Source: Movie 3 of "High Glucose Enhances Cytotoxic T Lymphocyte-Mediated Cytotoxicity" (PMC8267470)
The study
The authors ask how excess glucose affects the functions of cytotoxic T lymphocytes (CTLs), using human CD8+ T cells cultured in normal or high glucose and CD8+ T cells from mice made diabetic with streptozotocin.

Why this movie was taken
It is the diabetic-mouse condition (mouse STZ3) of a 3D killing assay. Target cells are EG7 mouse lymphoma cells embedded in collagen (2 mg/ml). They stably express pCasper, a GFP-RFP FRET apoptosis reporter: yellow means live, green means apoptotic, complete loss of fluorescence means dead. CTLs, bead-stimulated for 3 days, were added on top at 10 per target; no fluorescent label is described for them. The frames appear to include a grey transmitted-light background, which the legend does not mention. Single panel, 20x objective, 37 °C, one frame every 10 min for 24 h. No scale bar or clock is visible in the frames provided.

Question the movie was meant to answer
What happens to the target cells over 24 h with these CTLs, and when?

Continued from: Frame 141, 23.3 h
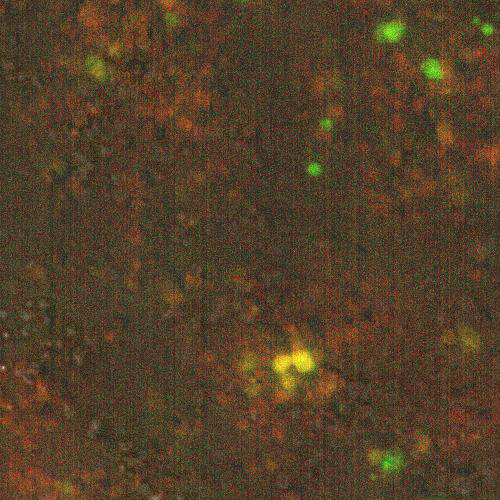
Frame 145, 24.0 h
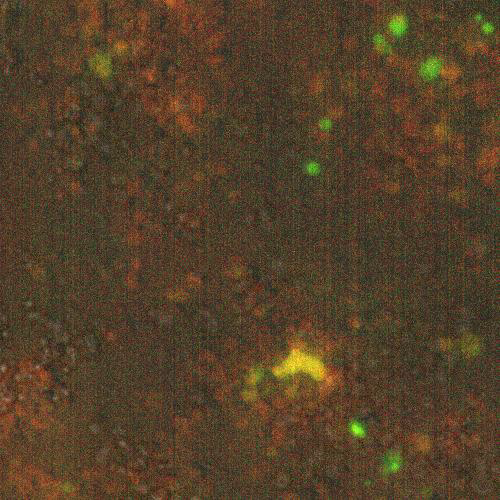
The CTLs' attack is probably still active at the end of the movie, as one more EG7 cell is caught switching. A dim double-positive target beside the lower-right GFP-dominant body has apparently crawled away by 23.5 h. It is elongated with pCasper intact at 23.7 h, leans toward GFP at 23.8 h and is compact, bright and GFP-dominant by 24.0 h. Caspases thus cleaved most of its reporter within about 20 min, as fast as at 10 h, so the late decline in hits probably reflects scarce targets or rarer encounters rather than slower execution. No CTL is visible beside it.

At upper right, the GFP-dominant cell divides into two unequal bodies by 23.5 h, which touch and separate again, fitting apoptotic fragmentation with membranes still holding reporter.

The bright central survivors part, rejoin by 23.8 h and stretch into an arched group, still crawling with intact pCasper. Killing was late to start, then extensive, but incomplete at 24 h; how glucose contributed needs the control movie.

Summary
CTLs must enter the collagen, find EG7 targets and trigger caspases through granzymes or death receptors. Caspases then cut pCasper, so GFP dominates over RFP until the membrane fails and the reporter escapes. For about 5 h, nearly all targets kept intact pCasper, crawled, and some probably divided, although presumed CTLs overlay several of them. Those presumed CTLs were mostly slow, shifting no more per frame than the targets. Sustained killing became clear between 5.8 and 7.2 h, with about eight GFP-dominant targets, and more than twenty GFP-dominant bodies by 8.8 h. Conversion then spread patchily, breaking into the lower-left clump by 11.5 h, when double-positive area had halved; GFP-dominant area peaked at about 13 h. Individual switches took about 10–20 min in the cells followed, often with blebbing or break-up, while reporter loss followed after 20 min in one pair and about seven hours in one cell. From about 14 h, clearance outpaced new hits. At 24.0 h only a few GFP-dominant bodies, one bright central group with intact pCasper and dim remnants remained. CTLs faded from view early, so their role in each death is inferred.

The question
Over 24 h most EG7 cells die, predominantly through a visible caspase-active stage. Killing begins in earnest at about 6–7 h, is heaviest at about 8–14 h, then declines, with a late switch still caught at 23.7–24.0 h. Double-positive area ends at about one-tenth of its starting value. The frames at 0.0, 7.2, 11.5, 14.0 and 24.0 h show this course clearly. Movie 1, with targets alone, shows that it is not spontaneous: GFP-dominant area stays below about 2% of the field and double-positive area more than doubles. CTL addition is therefore the likely cause, though contacts are unseen and lysis without a GFP stage could pass for displacement or defocus. With control-mouse CTLs (Movie 2), GFP-dominant area passes 1% of the field at about 10 h rather than 7 h, double-positive area halves at about 21 h rather than 11.5 h, and about two-thirds of its starting value remains at 24 h. Killing by the diabetic-mouse CTLs is thus earlier and more complete in this pair of wells. One field each, with different target density and focus, cannot assign that to glucose; replicate mice are needed.

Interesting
1. *Switching is fast, but membrane failure is variable.* In another pCasper study, GFP rise with FRET loss marked apoptosis and a later sudden loss marked secondary necrosis [PMC9043813]. Here that delay ranged from about 20 min to seven hours. Perforin dose, the granzyme, Fas or TRAIL route, or membrane-rupture machinery might set it; CTLs from diabetic mice can carry more TRAIL [PMC8899024], while gasdermin E was dispensable for secondary necrosis in another system [PMC12697764]. I am confident of the variability, not its cause. Test with perforin-, Fas- or TRAIL-blocked killing, gasdermin E-null targets and a membrane-impermeant dye.

2. *Neighbours die in local waves, yet some outlive adjacent deaths by an hour or more.* This could reflect serial killing, CTL recruitment or accumulated sublethal hits, as shown for other targets [PMC8410835]. The pattern is fairly certain; the mechanism is a guess. Test by tracking labelled CTLs with target calcium and caspase reporters.

3. *At 24.0 h, dim RFP-leaning haze lies where clumps had been.* It rises there from about 16 h relative to never-occupied gel and appears in Movie 2 as well, so global display scaling does not explain it. Corpses may retain cleaved RFP, or corpses and CTLs gathered there may be autofluorescent; two targets or pairs that lysed early left no clear residue at once, which argues against simple retention. Confidence in the source is low. Test with raw channels, reporter-negative targets and viability staining.

